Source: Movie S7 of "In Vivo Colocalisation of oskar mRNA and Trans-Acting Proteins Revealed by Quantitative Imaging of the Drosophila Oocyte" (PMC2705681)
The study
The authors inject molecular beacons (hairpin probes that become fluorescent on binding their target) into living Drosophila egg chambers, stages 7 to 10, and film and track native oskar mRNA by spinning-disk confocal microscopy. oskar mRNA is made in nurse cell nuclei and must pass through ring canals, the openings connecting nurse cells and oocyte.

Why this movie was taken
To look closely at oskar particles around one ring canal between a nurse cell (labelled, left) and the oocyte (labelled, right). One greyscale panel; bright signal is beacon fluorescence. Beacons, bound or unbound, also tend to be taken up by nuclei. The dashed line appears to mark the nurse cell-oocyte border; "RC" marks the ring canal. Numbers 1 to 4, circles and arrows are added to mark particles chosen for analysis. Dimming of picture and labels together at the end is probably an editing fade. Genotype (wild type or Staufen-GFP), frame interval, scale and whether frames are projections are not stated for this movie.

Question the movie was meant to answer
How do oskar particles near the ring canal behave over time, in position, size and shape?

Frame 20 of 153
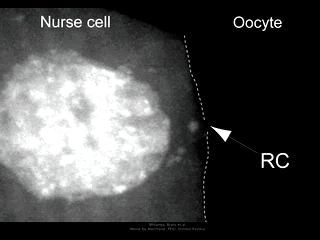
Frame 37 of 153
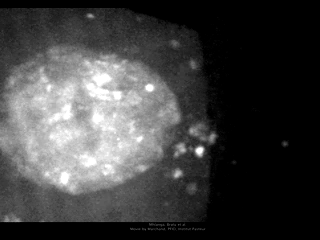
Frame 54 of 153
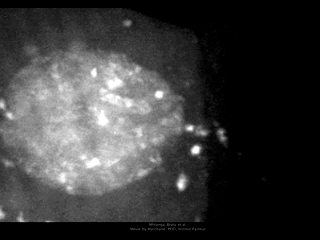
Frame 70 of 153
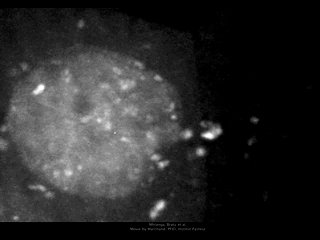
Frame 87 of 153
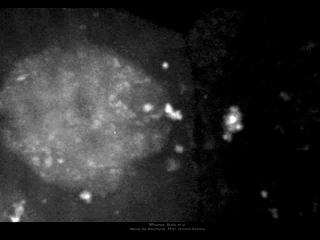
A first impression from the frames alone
The nucleus points a blunt tip at the canal, with oskar cargo at that tip, in two episodes. In the frames, the nuclear edge reaches toward the canal at 31 as many particles appear directly ahead of it. It is drawn to a tapered point at 87 to 90 with the bright particles that probably become particle 4 at its apex. By 94 the point is blunter and particle 4 lies detached ahead of it. The inference is that nucleus and cargo may be pulled by the same canal-directed force, such as motors on microtubules passing through the canal or flow into it, so that nuclear shape reports pulling episodes. An equally possible reading is that the nucleus bulges for other reasons and cargo collects in the narrowest gap.

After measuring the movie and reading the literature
Nuclear tips mostly reflect touching bright RNA particles
In this one nurse cell the nucleus stays bluntly pointed towards the opening into the egg cell and later draws back, but the two sharp "tips" described are mostly bright RNA particles touching its outline, and nothing measured ties its shape to the arrival of that RNA.

This is one nucleus at one canal in one movie. There is no envelope marker, depth or motor test, so causes remain untested.

The first reader saw a nurse cell nucleus drawn twice to a tip at the canal with oskar cargo at the apex, and suggested a shared pull. The setting is real: particles lie at or near the canal-facing edge at t8-t15 and t34-t38, and that edge is bluntly pointed. Its apex angle is 118-136 degrees in all time points measured from t4 to t44, against 144-152 for a synthetic round nucleus. That pointing is persistent, not episodic.

The sharp tips are another matter. In outlines that keep the particles, ten time points have a near-tip angle under 50 degrees. All ten return to 111-145 when particles are removed, and five of them lie outside both claimed episodes. A synthetic control shows that true cones of 100-140 degrees survive this removal, and that one particle on the rim sharpens an unfiltered outline. A real spike narrower than about 26 pixels would be lost, so I cannot exclude one. With particles removed, angles of 125 or less occur in 1 of 6 time points of the first episode, 8 of 11 between the two and 3 of 6 of the second.

Shape does not follow cargo. The edge advances during t4-t8 when cargo is scarce, and retreats as cargo rises; two thirds of that advance is shared with the cell border. None of three outline settings gives a significant relation of angle or tip position to cargo in circular-shift tests. Against my reading, an unadjusted test had reached p=0.044 for narrower angle with more cargo, and another p=0.013 in the opposite sense for frame-to-frame change.

Particle 4 lay at the edge until t38, then held its place to t61 while the nuclear edge withdrew to more than 40 pixels away. They do not travel together. Whether it had just left the nucleus cannot be told without depth.

None of five other movies repeats the finding, though three cannot test it. Angular nuclei in S1 and S9 were judged by eye.

The paper prints these images but analyses particles only; all five main figures were opened. Dynein-driven flow through these canals is the nearest known result and makes a pull plausible in general. Here it is unsupported: touching particles on a persistently blunt, mobile nucleus explain the two tips best, about 70 percent.

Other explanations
(1) Nucleus and cargo pulled by one canal-directed force: about 0.08. For: the blunt point faces the canal; cortical dynein moves microtubules and neutral cargo through these canals at stage 9 (PMC8896832). Against: 0 of 3 outline settings show a significant shape-cargo association; cargo rises during retreat; particle 4 and nucleus separate. Untested: motors.
(2) Particles are leaving the nucleus at that side: about 0.12. For: bright spots overlap the disc at t31-t35 and are outside at t36-t39; export is reported by the paper (Fig 1C). Against: overlap in a projection is ambiguous and tracking before t36 may switch spots. Untested: depth.
(3) Focus, tilt or field drift alone: about 0.10. For: the border moves right with the first advance, reducing it from 21 to about 7 px; interior texture also shifts left late, about 21 px by t72. Against: by t60 the nuclear edge recedes some 40 px from a particle that hardly moves.

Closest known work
Nearest opened: PMC8896832 (passages), dynein-driven microtubule gliding and bulk flow through nurse cell-oocyte canals. Same: cell type, stage range and canal-directed transport. Differs: passages read do not report nuclear tapering. PMC12915960 (passages): nurse cell nuclei must be kept off canals, canal-attached actin from stage 7, nuclei blocking canals in frl mutants. Same: nucleus-canal distance. Differs: stage 10B focus, no RNA. PMC2705681 (source, opened): same images, particle analysis only. PMC5286366 seen only as a search listing. PMC9340552 and PMC2613086 could not be opened. Left as new: at most, a description of one blunt-pointed nucleus that withdraws; no mechanism.

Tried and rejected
Half-maximum mask cut inside the dim rim. Radial edge tracker locked on interior speckles; its numbers are discarded. Low thresholds leaked into cytoplasm and particles. Apex angles after t44 are noisy and unused. Unadjusted p values in a check are replaced by circular-shift tests. Automatic border finding is unreliable after about t42. An earlier draft gave the retreat as 6-7 um without subtracting border motion; relative to the drawn border it is roughly 5 um. The earlier draft also said the mutant movie had almost no cytoplasmic cargo; Fig 5 shows bright spots between nuclei, so that argument is dropped.

